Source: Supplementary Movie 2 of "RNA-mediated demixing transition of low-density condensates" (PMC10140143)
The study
The authors use optical diffraction tomography, a label-free method that maps refractive index (RI) in living cells, to estimate the total mass density of membrane-less condensates and compare it with the surrounding cytoplasm or nucleoplasm. Higher RI means more biomolecular mass per volume.

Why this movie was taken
It is a time-lapse of live human U2OS cells expressing G3BP1-EGFP, a fluorescent marker of stress granules, treated with 500 μM sodium arsenite (oxidative stress). Imaged on an HT-2H microscope with combined RI and fluorescence. Grey is RI, displayed over 1.337-1.37 (brighter is higher); green is G3BP1-EGFP. The two side-by-side panels appear to be the same cell: left, RI with green overlaid; right, RI alone (layout inferred from the frames). The printed clock runs from 0 to 1785 s over 120 frames, about 15 s apart; when arsenite was added relative to 0 s is not stated. Scale bar 10 µm.

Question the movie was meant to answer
How does the G3BP1-EGFP signal behave over time in an arsenite-treated cell, and how does the RI at the same positions compare with the surroundings?

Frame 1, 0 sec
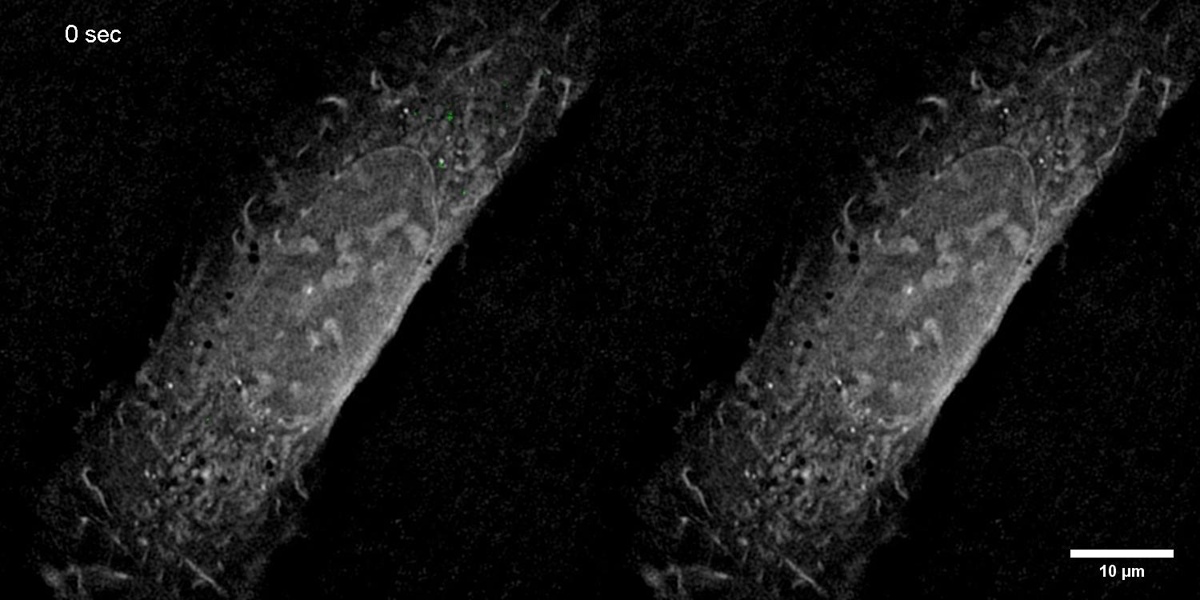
This human U2OS cell is being tested for how it condenses its stalled mRNA under oxidative stress, and for whether the condensates hold more mass than the cytosol around them. In unstressed cells, G3BP1 is mostly dispersed in the cytoplasm while ribosomes occupy the mRNA. From other work, arsenite activates the kinase HRI, which phosphorylates eIF2α and blocks initiation; ribosomes run off, and the exposed mRNA binds G3BP1 and crosslinks it into stress granules.

At clock zero the cell has little G3BP1 assembly: only a few tiny, faint G3BP1-EGFP puncta lie in the cytoplasm, mainly beyond one pole of the nucleus. They may be early granules, or autofluorescent vesicles. Dispersed G3BP1 is probably present but too dim to display.

Refractive index already maps the cell's own mass. Lobed nucleoli, condensates packed with rRNA and protein, stand out from the nucleoplasm within a thin nuclear envelope. The cytoplasm holds curved threads, probably mitochondria, compact dense specks that may be lipid droplets, and round low-index vesicles, probably fluid-filled. One G3BP1 punctum adjoins a dense speck, but the others have no obvious dense counterpart, so high index alone cannot identify a stress granule.

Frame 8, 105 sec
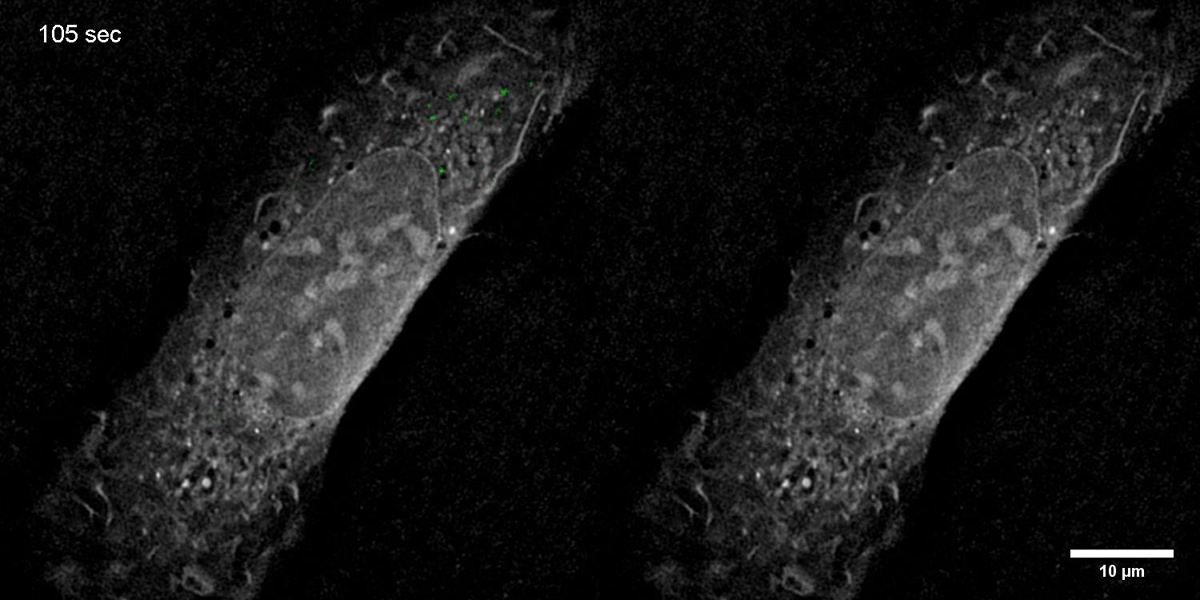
The cell is still in the lag before stress granules grow, with perhaps the first hint of G3BP1 assembly. G3BP1-EGFP puncta stay at one to a few for most of the interval, then number roughly half a dozen or more at 105 s, scattered beyond the same nuclear pole. They remain tiny and flicker between time points, so this could be nucleation of small mRNA–G3BP1 clusters or puncta drifting through the focal plane. A lag would be expected if ribosomes must first run off before enough bare mRNA is available to bind G3BP1.

The puncta show no consistent rise in refractive index over nearby cytoplasm. By contrast, a compact round body, dense and probably a lipid droplet, comes into view near the opposite pole by 60 s and persists without G3BP1. Vesicles shift position, so organelle movement continues, while the nucleoli keep their shape and contrast overall.

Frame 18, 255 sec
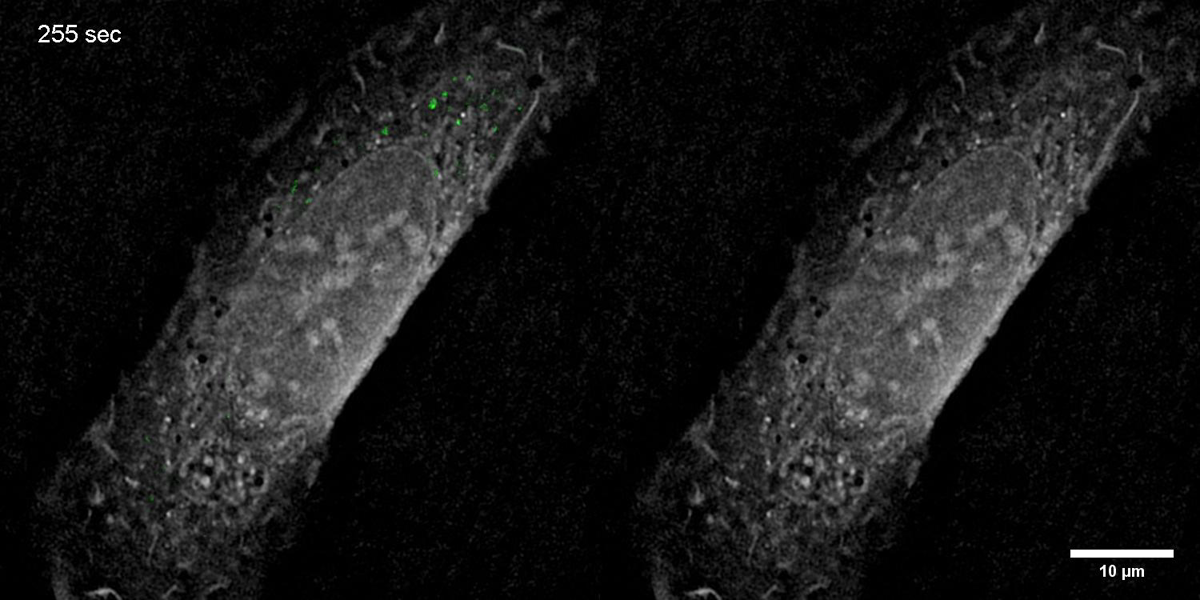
The cell now appears to be assembling G3BP1 into lasting clusters, which strengthens the case for early stress granule nucleation over focal flicker. Beyond the same nuclear pole, one G3BP1-EGFP cluster can be followed from about 135 s; it brightens and, by 255 s, is a compact body somewhat under 1 µm across. Fainter puncta increase around it and along the nuclear flank, though many still come and go. Ribosome run-off is probably releasing enough mRNA for G3BP1 to crosslink, and the clusters could grow by recruiting more mRNA–protein complexes or by merging; their size is too near the resolution limit to tell which.

The brightest cluster has no distinct refractive-index peak. A dense speck nearby lies beside G3BP1 signal rather than beneath the main cluster, so G3BP1 enrichment is not yet accompanied by an obvious gain in total mass.

The nucleoli remain dense, while a low-index vesicle becomes prominent near the cell's far edge, by swelling or moving into focus.

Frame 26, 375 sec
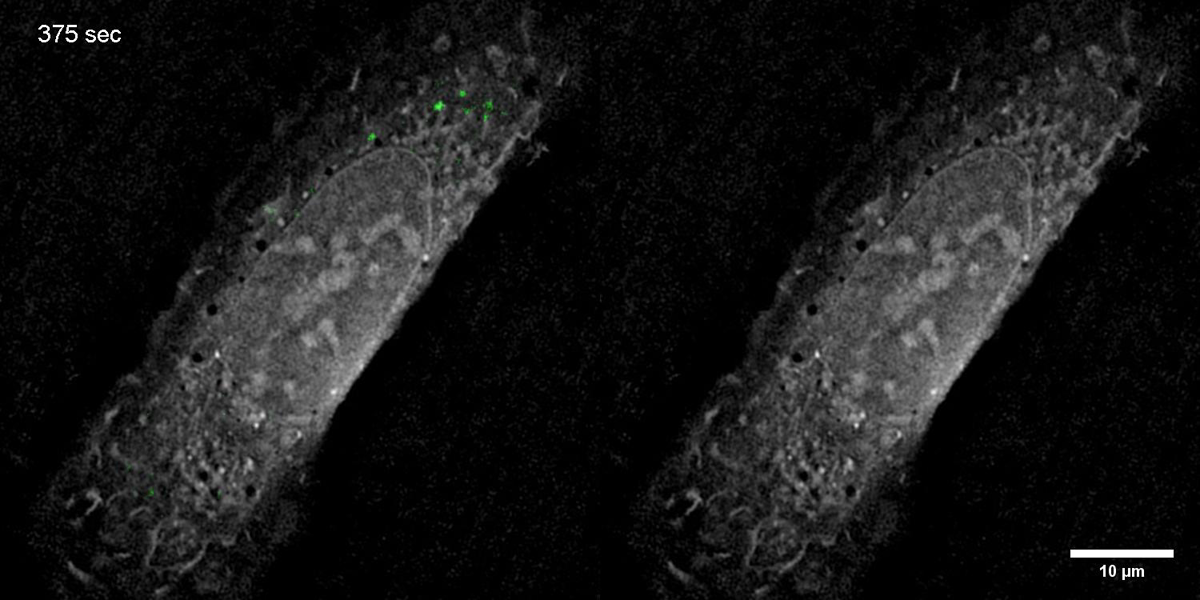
The cell now keeps a few G3BP1 clusters for minutes, while the small assemblies around them still flicker. Beyond the same nuclear pole, the main G3BP1-EGFP cluster stays put throughout, about 1.1 µm across and hardly growing. A second, just off the nuclear tip, can be followed from about 300 s, and a group nearer the cell edge stands out by 360 s. Around them the number of puncta swings between about six and a dozen from one time point to the next, so the low count at 375 s is no firm sign that small granules have been absorbed. Early mRNA–G3BP1 clusters may form and dissolve quickly until they are large enough to last, although focus drift would also hide the faint ones; no merger is resolved. Faint puncta at the opposite end of the cell at several time points up to 375 s hint that assembly is not confined to one pole.

The main cluster still has no distinct index peak. The dense speck near it is displaced by 300 s and no longer evident there at 375 s, while G3BP1 remains, so the speck was probably a separate organelle.

The nucleoli hold their form, and peripheral threads, probably mitochondria, look more looped in places, by bending or focus change.

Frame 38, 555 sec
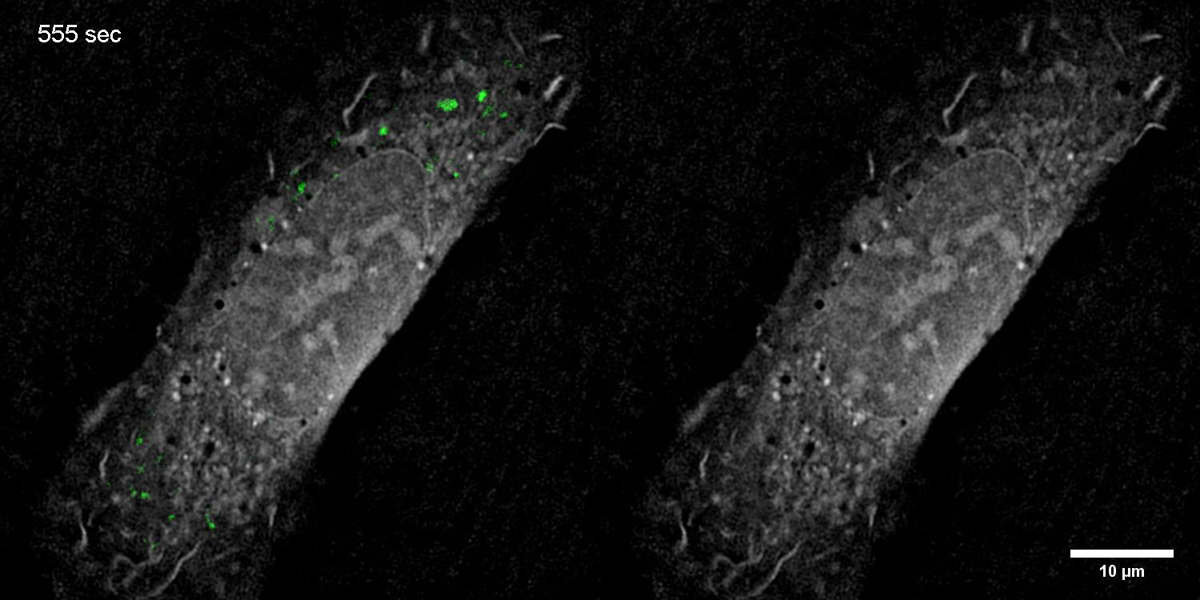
The cell is now clearly growing stress granules, and for the first time it appears to fuse them. Beyond the nuclear tip, the main G3BP1-EGFP cluster and a small neighbour sit side by side at 435 s, touch by 450 s and form one elongated body by 495 s. Its length falls from about 3.0 µm at 480 s to 2.3 µm by 555 s, giving a more compact oval, as expected if mRNA–G3BP1 networks join and slowly relax, although close packing without full mixing would look similar. The joined body covers more area than the two did before contact, so it is probably also still capturing G3BP1.

Assembly also spreads: G3BP1 puncta persist along the nuclear flank from about 465 s and multiply at the opposite pole by 525–555 s. Nucleation and coarsening probably run together as stalled mRNA accumulates throughout the cytoplasm.

Even the enlarged granule has no distinct refractive-index peak, so G3BP1 is enriched without an obvious excess of total mass. The nucleoli remain dense. Longer peripheral threads, probably mitochondria, come into view, perhaps by focus change.

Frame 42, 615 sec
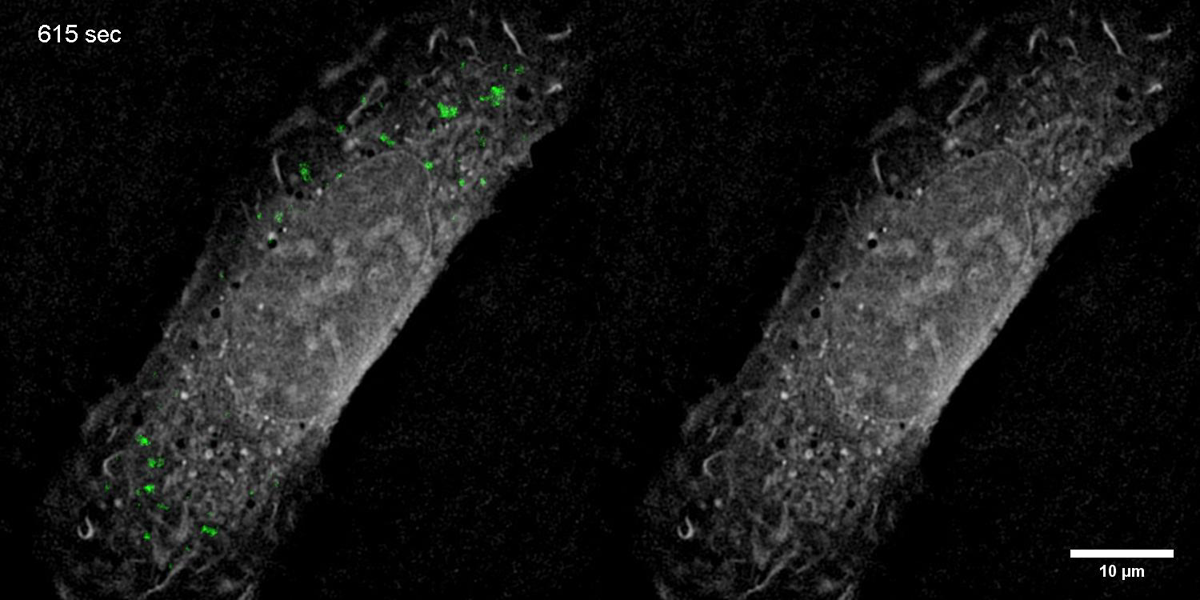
The cell is extending stress granule assembly around the nucleus and making it more durable; G3BP1-EGFP coverage rises about 1.7-fold in this minute. At the opposite pole, several puncta that were faint at 555 s now persist and brighten, and near the nuclear tip one punctum stays beside the envelope from 585 s. The cluster closest to the cell edge gains most: it incorporates or crowds against its small satellites and grows from about 1.3 to 3.4 µm², forming a lumpy body by 600–615 s that overtakes the main granule. Persistence at both poles suggests that free mRNA is rising throughout the cytoplasm, although a slight focus change could reveal some puncta.

The main granule stays about 2 µm across. It keeps its shortened form but has a ragged outline by 600–615 s, so its joined parts have not rounded fully. It may be loosely packed subclusters that mix slowly, or noise at the display threshold may roughen its edge.

Neither large granule shows a distinct refractive-index peak; both blend into the textured cytoplasm, unlike the still-dense nucleoli. Probable mitochondria at the periphery look more curled, by bending or a focus change.

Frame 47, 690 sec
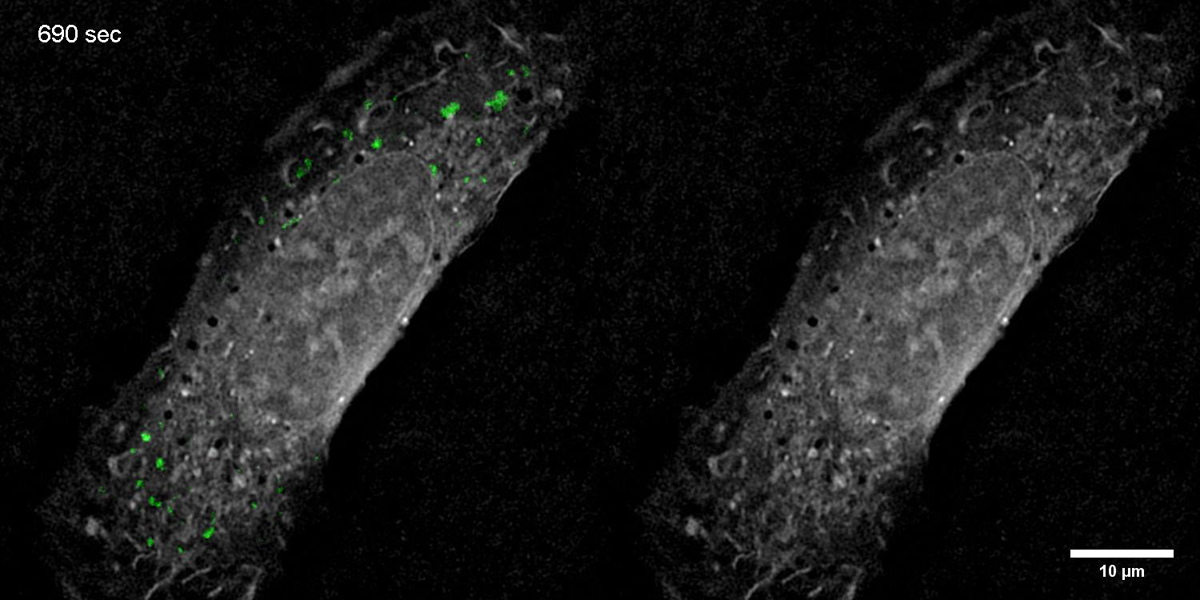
The cell is now mostly consolidating the stress granules it has, with little net growth. Beyond the nuclear tip, the two largest G3BP1-EGFP granules keep their positions and remain about 2 µm across; the one nearer the cell edge briefly looks looser at 675 s, then more compact at 690 s. A smaller, elongated granule above the envelope becomes compact by 675 s, which could be relaxation of a joined mRNA–G3BP1 network or a turn in orientation. Puncta along the nuclear flank line up by 660–675 s, and those at the opposite pole persist, so assembly is still distributed. Fusion is probably limited by how slowly granules meet in crowded cytoplasm.

Neither large granule gains a distinct refractive-index peak, even though the nucleoli remain resolvable.

Probable mitochondria change shape: one rod near the nuclear tip looks like a ring by 690 s, and a hook at the opposite pole becomes a compact body. Arsenite-induced oxidative damage could cause this, but so could focus change. A thin dense ridge appears along the nearby cell margin, probably a membrane fold.

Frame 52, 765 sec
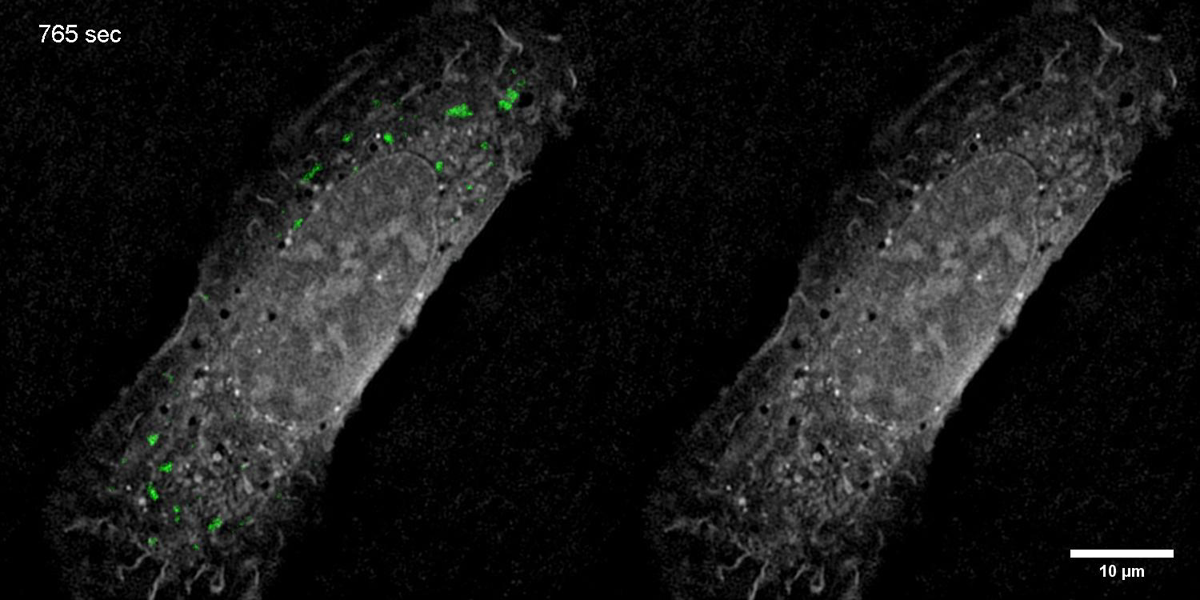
The cell holds its larger stress granules while its smallest G3BP1 assemblies come and go. G3BP1-EGFP coverage first climbs by about a quarter to a peak near 720 s, as faint puncta multiply along the nuclear flank and at the pole opposite the main granules, then falls back by 765 s as many of them are lost in both places; the persistent ones look somewhat larger. Small clusters may form and then dissolve or feed their neighbours, but I cannot follow a merger, and loss in two distant regions together makes a focus change a strong alternative.

Beyond the nuclear tip, the main granule becomes elongated by 720 s and stays so, and the one near the cell edge changes outline repeatedly without rounding up. The patch on the nuclear flank also remains loose and stretched. This fits clustered, slowly mixing mRNA–protein networks better than freely flowing droplets, with crowding organelles perhaps shaping them. None gains a distinct refractive-index peak.

The ring and hook of probable mitochondria fade from view as other dense specks appear, favouring a focus change over oxidative damage. The nearby margin folds into a point by 735 s, suggesting local membrane retraction or ruffling.

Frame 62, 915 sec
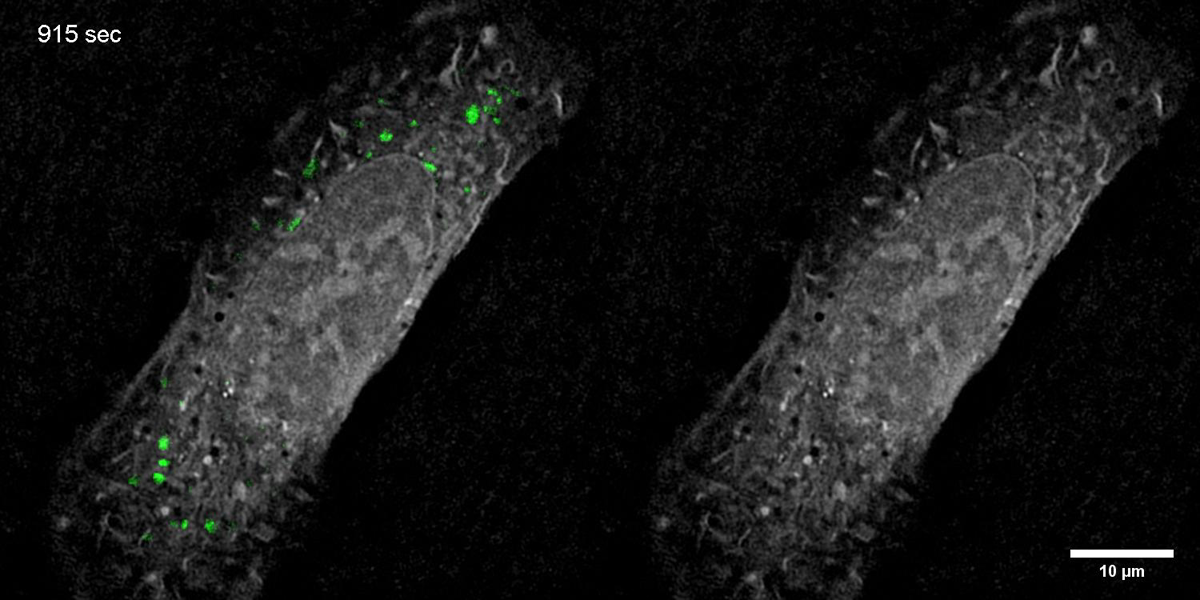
The cell seems to lose and then regain much of its visible stress granule signal, while its larger granules are rearranged and drawn together without clear fusion. G3BP1-EGFP coverage drops by about 30% to a low at 795–810 s, mainly along the nuclear flank and at the opposite pole, and is restored by 915 s. The larger granules persist throughout, so passing defocus of the small ones is more likely than dissolution of the network.

Beyond the nuclear tip, the main granule shifts somewhat over 1 µm toward the edge granule and changes from elongated to compact between 795 and 840 s, staying so through 915 s. Relaxation could do this, but so could rotation, in which case its elongated outline says little about slow mixing. The edge granule shifts about 2 µm toward the main one while it breaks up, into two bodies by 870 s and several puncta by 915 s, through fragmentation or because loosely joined parts pass out of focus.

At the opposite pole, three granules brighten and close up into a row yet remain distinct, perhaps carried together by cytoskeletal or organelle movement.

The main granule still has no refractive-index peak, and a dense speck overlapping G3BP1 on the nuclear flank at 795 s is soon lost while G3BP1 remains, again suggesting a separate organelle. The folded margin straightens by 870 s, consistent with ruffling rather than lasting retraction.

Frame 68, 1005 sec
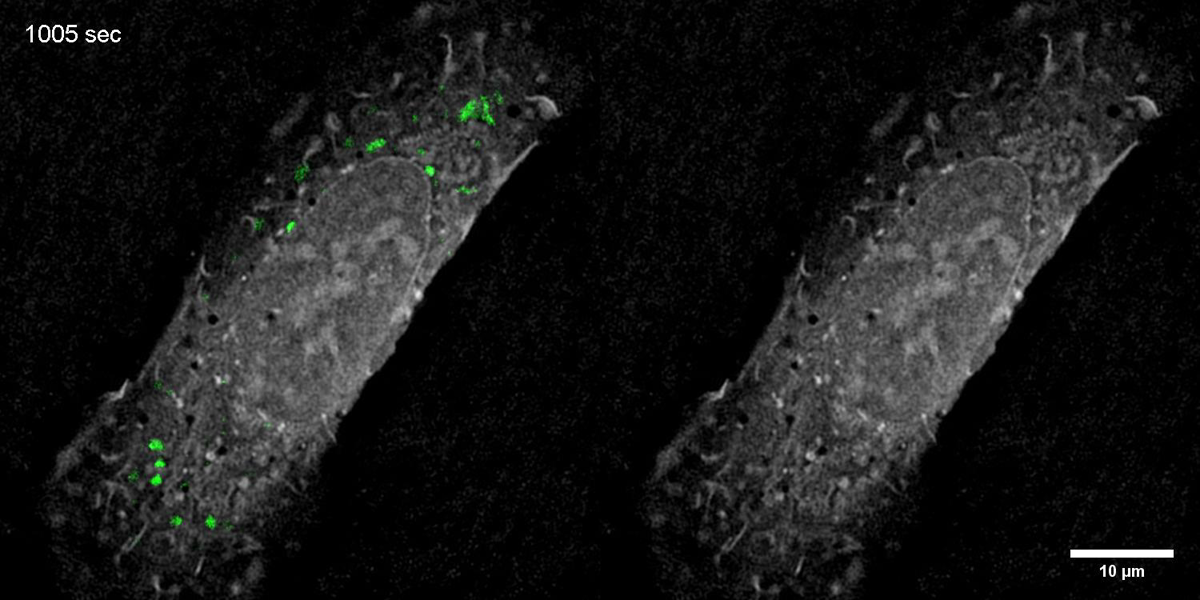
The cell is regathering its stress granules beyond the nuclear tip. The scattered G3BP1-EGFP puncta left by the edge granule draw in beside the main granule and first bridge to it by about 930 s; from 960 s the two stay in contact, and by 1005 s they form one irregular body about 4 µm long. The apparent break-up at 915 s was therefore not lasting dispersal. The main granule stretches again from about 960 s, so its compact phase was not stable relaxation. Weakly linked mRNA–G3BP1 subclusters, pulled about by moving organelles, would behave this way, although tilt through focus could contribute.

At the opposite pole, the row of three granules stays close but unfused, while faint satellites nearby thin out. Contact alone evidently does not ensure rapid merging.

The combined granule still has no refractive-index peak. A denser, mesh-like patch between it and the nucleus, probably crowded organelles, contains little G3BP1. The adjacent hooked margin straightens by about 975 s while the fold at the cell corner broadens, suggesting continued ruffling.

